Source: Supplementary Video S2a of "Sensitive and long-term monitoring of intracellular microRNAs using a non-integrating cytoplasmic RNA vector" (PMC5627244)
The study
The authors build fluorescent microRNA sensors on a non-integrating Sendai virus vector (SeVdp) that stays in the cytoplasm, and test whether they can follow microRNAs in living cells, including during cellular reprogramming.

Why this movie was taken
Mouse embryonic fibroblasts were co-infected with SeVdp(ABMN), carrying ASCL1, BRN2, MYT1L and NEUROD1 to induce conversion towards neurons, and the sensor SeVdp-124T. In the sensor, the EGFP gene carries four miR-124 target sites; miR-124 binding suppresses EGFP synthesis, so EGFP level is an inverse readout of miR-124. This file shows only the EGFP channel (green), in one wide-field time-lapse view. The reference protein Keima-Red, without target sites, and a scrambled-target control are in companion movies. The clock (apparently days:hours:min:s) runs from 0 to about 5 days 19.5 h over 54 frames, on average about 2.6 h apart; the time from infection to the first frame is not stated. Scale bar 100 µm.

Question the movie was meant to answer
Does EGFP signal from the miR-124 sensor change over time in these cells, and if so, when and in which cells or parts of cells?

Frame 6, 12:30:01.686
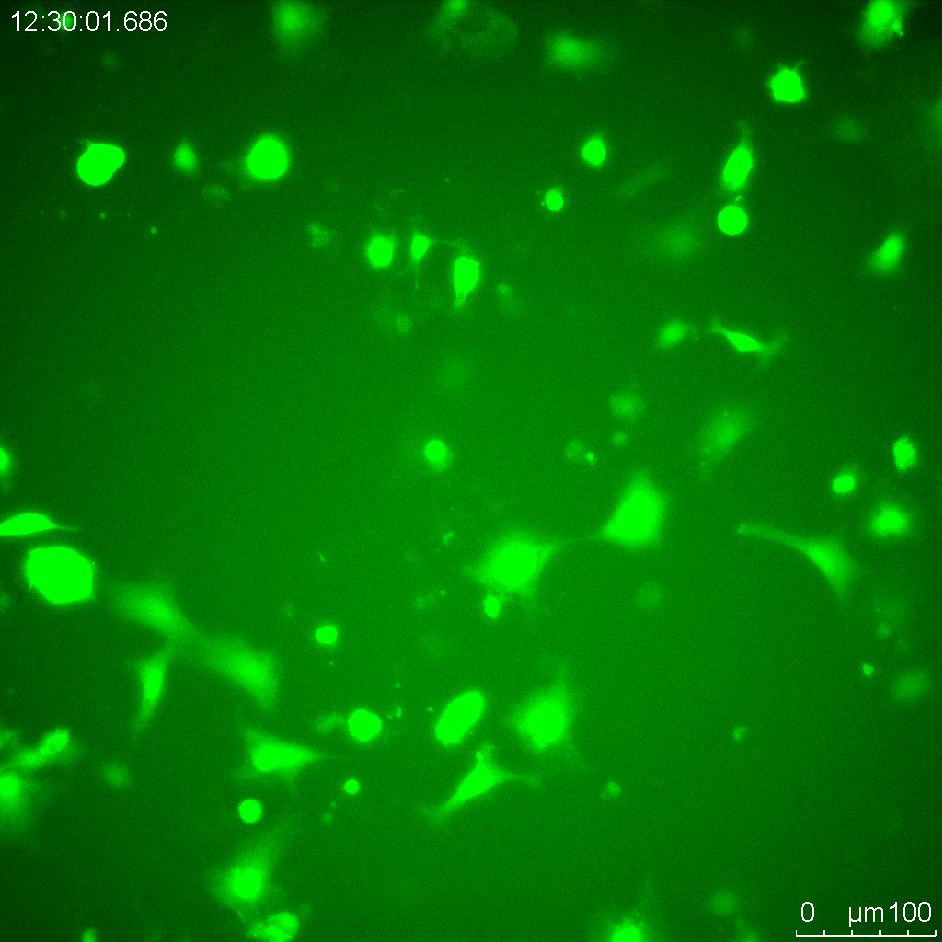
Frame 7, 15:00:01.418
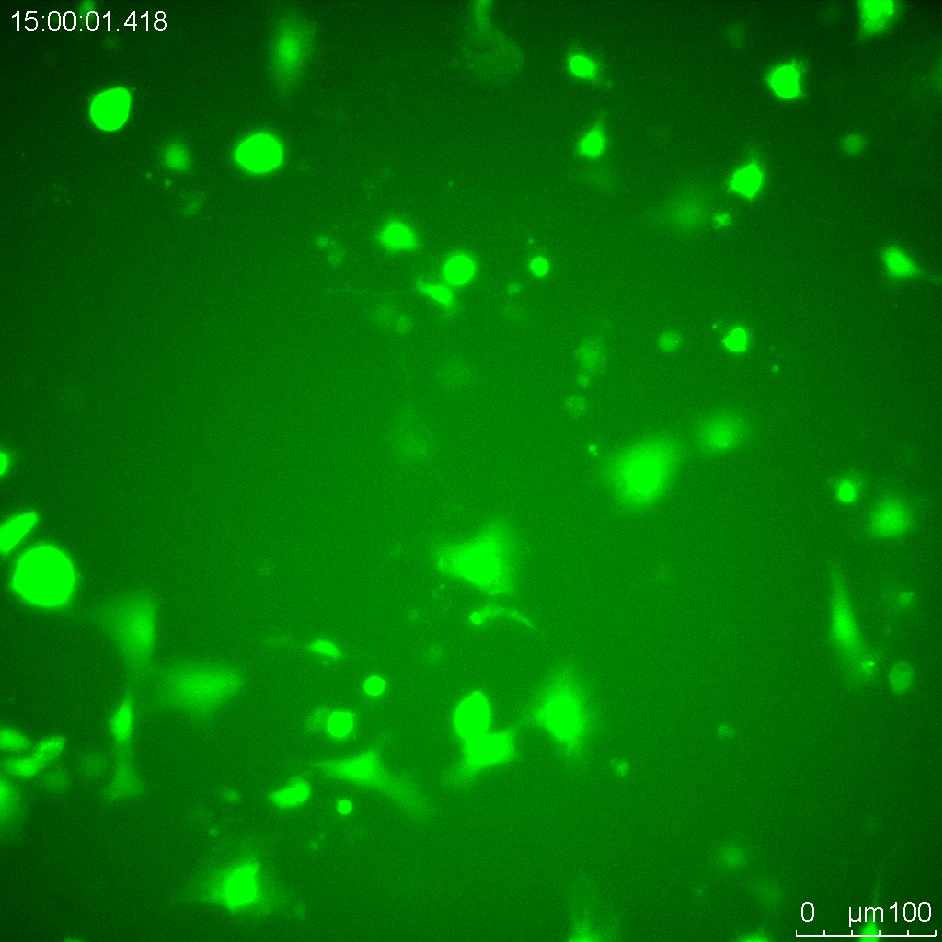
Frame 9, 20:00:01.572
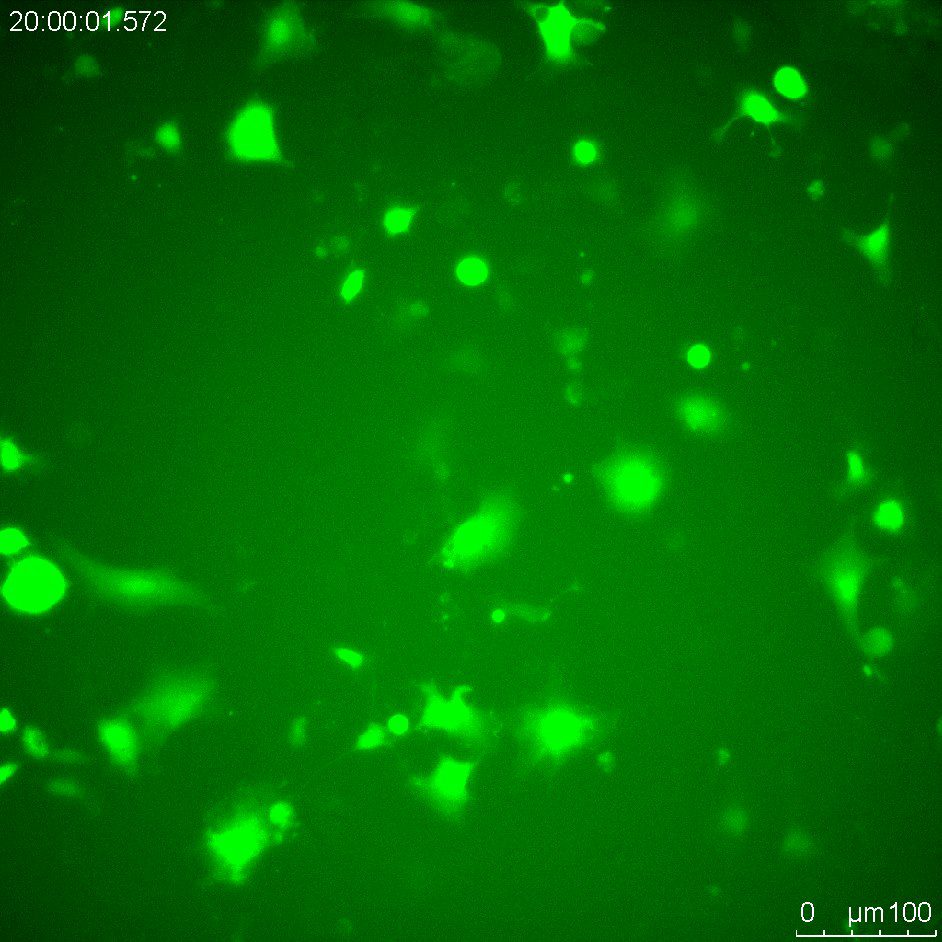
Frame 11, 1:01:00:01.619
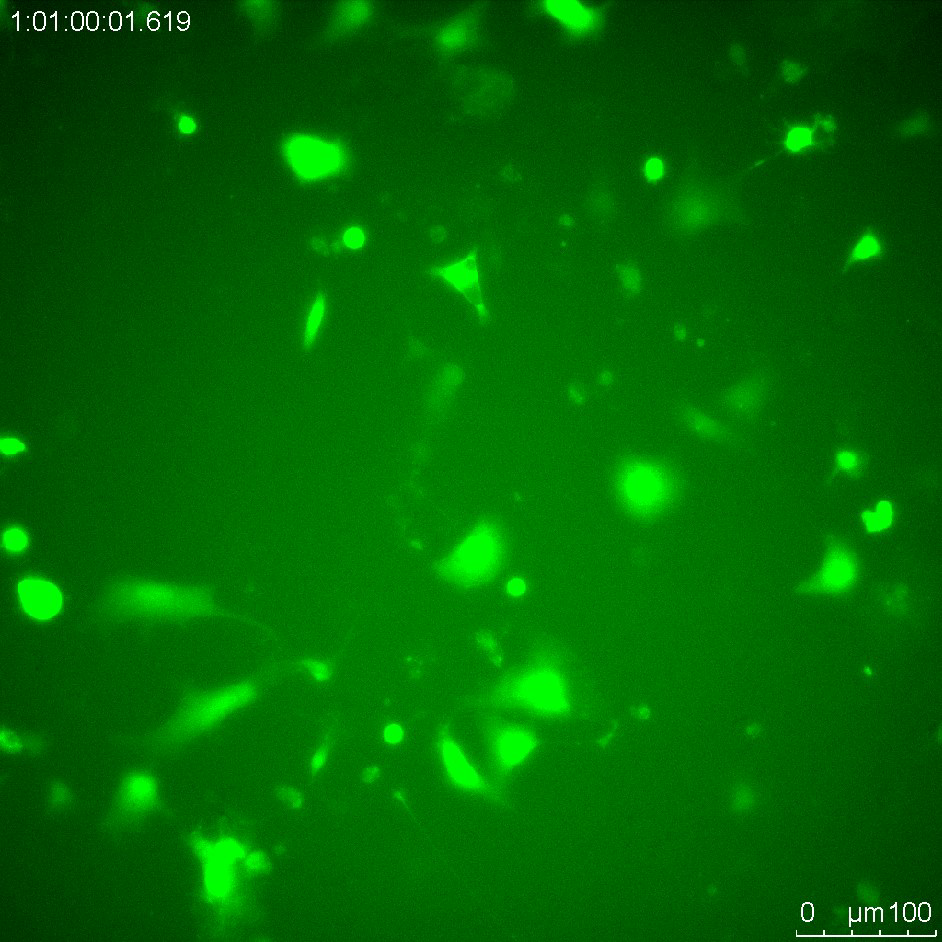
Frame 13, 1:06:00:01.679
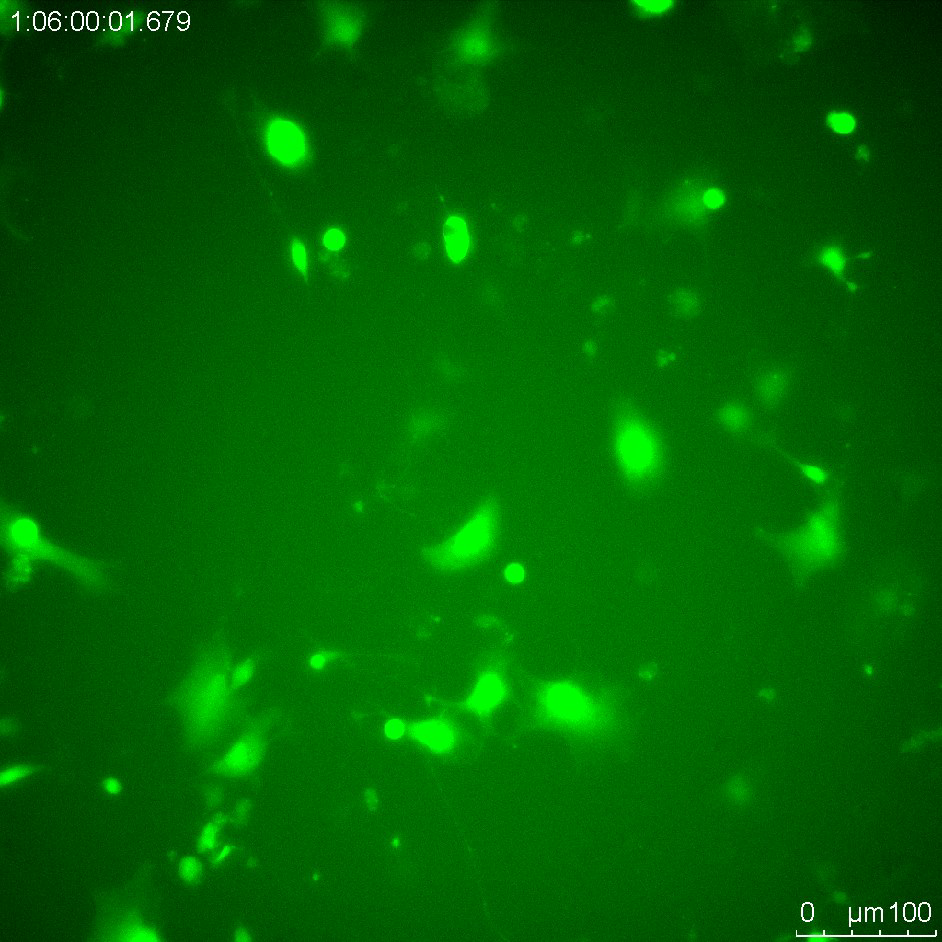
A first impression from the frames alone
Target-independent, switch-like loss of EGFP with Keima-Red retained. Bright cells become small EGFP-dim bodies within one 2.5 h interval while Keima-Red stays bright. The notes find the same frequency in the scrambled control (about 4% per interval), so miR-124 is not needed. Simple lysis should release both soluble proteins. Acid quenching of EGFP during death or engulfment, with acid-stable Keima, is plausible but unproven; selective proteolysis of EGFP or excitation-dependent behaviour of Keima are alternatives. It matters for the method because a two-colour ratio would score these bodies as strongly miR-positive.

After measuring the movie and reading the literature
Dying reporter cells lose green, keep red
In 18 hand-checked cases, bright reporter cells turned within 2.5 hours into compact bodies that lost more green protein than red reference protein, and 12 of the 18 carried a control sensor without microRNA sites, so such red-dominant bodies are probably corpses and not microRNA-positive cells.

No dye, pH or brightfield record exists for these fields, so death and its mechanism are inferred here; the colour change is what was measured.

Fibroblasts carry a virus that makes EGFP, whose message bears the miR-124 sites, and Keima-Red (KR), which does not. The first reader saw bright cells become small EGFP-dim, KR-bright bodies within one interval. This is real. In 18 hand-picked events EGFP fell to a median 25% and KR to 63%. Most KR peaks are saturated, so equal loss of both could have imitated this. I therefore measured only pixels unclipped in both films: the EGFP/KR ratio fell to 41% (range 15-72%), and all 18 lay below the 5th percentile of 340 control pairs that stayed bright. Choosing cells on green alone, KR-only bodies stood where green cells had been in 55 of 154 and 49 of 175 disappearances, two to three times the chance figure. The two sensors behave alike, and dim bodies accumulate in both fields.

Several results narrow the claim. KR is not fully retained: it fell in 17 of 18 events. The relative loss is about 2.5-fold, not all-or-none. The 4% rate could not be reproduced, because automatic linking gave nearly as many reversals as drops. More green cells vanished in both colours than became KR-only, and migration cannot be separated from complete lysis there. The 18 were chosen by eye, so they prove existence, not frequency.

Twelve of the 18 events carry no miR-124 sites, so miR-124 is not needed. Shrinkage and fragmentation point to death. I slightly favour leakage through a failed membrane with partial retention of Keima, since KR also falls and GFP loss on membrane damage is documented. The first reader argued that lysis should release both proteins; unequal release would suffice, though it is untested. Acid quenching in an engulfing cell remains a strong rival: it is known for green-red corpses, Keima survives acid, unlabelled engulfing cells would be invisible, and the milder unclipped ratio makes the required acidity less extreme than I first calculated.

The source text I read treats KR as a reliable reference and does not discuss these bodies. Yet Fig. 2d prints red-dominant bodies in the control, miR-302a and miR-9 columns. The practical lesson holds: a colour ratio may score corpses as miRNA-positive unless dead cells are excluded. This does not overturn the paper, whose claim about neurites has RT-PCR support. The parts are known; only the case in this sensor is new.

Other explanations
1. Acid quenching after engulfment, about 33%. For: EGFP pKa about 6, Keima acid-stable and protease-resistant, dim bodies often clustered. Against: total EGFP loss would need about pH 5.1-5.9, and some 14-µm bodies look isolated. But unlabelled engulfing cells are invisible, and the milder relative loss in unclipped pixels (0.41) needs only about pH 5.8 by the same formula, which weakens my pH argument. The Keima excitation band is not given in the passages read.

2. Selective proteolysis of EGFP, about 10%. Untested.

3. miR-124 repression, under 2% for these abrupt events: the scrambled sensor shows them, and stopping synthesis does not clear stable EGFP in 2.5 h (established knowledge).

4. Display clipping with equal loss, focus, bleaching or a tracking swap, about 5% as the full account. Clipping was tested and exaggerates the effect but does not explain it (18/18). Swaps were common in automatic links and removed by eye; selection by eye remains a bias.

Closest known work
All opened by keyword only.

Nearest: PMC11024195, epHero: mCherry-eGFP in apoptotic cells is designed to lose eGFP and keep mCherry in acid phagosomes. Same: green-lost, red-kept corpses. Differs: a fusion protein with added phagocytes, not separate reporters.

PMC6100089: GFP falls in A549 cells when the membrane is damaged. Differs: flow cytometry, no red reference.

PMC7279612: Keima is acid-stable, protease-resistant and pH-dependent in excitation. Differs: autophagy.

PMC5627244 (source): Fig. 2d prints the end state.

Left as new: only the observed switch in a miRNA sensor with separate EGFP and Keima, and the false-positive risk. One search for dead-cell artefacts in dual miRNA reporters returned nothing relevant, which is weak evidence of absence.

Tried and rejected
Event rate: rejected; reverse links were nearly as frequent as drops (8 vs 11, 5 vs 8; 10 vs 14, 14 vs 30).

KR peak as a measure of retention: rejected, clipped at 255. Integrated intensity and then unclipped-pixel ratios replaced it.

KR 'retained': narrowed; KR integral fell in 17/18.

'Switch-like loss': narrowed; EGFP does not reach zero and relative loss is about 2.5-fold.

Share of dying cells that go KR-only: not measurable, since disappearance of both colours mixes migration with lysis (99/154 and 126/175).

Flagged drops that were overlaps or passing cells (e.g. 124T 22-23 at (924,714), scrambled 7-8 and 32-34) were discarded. A check returned nothing and a check failed part-way; checks replaced them.

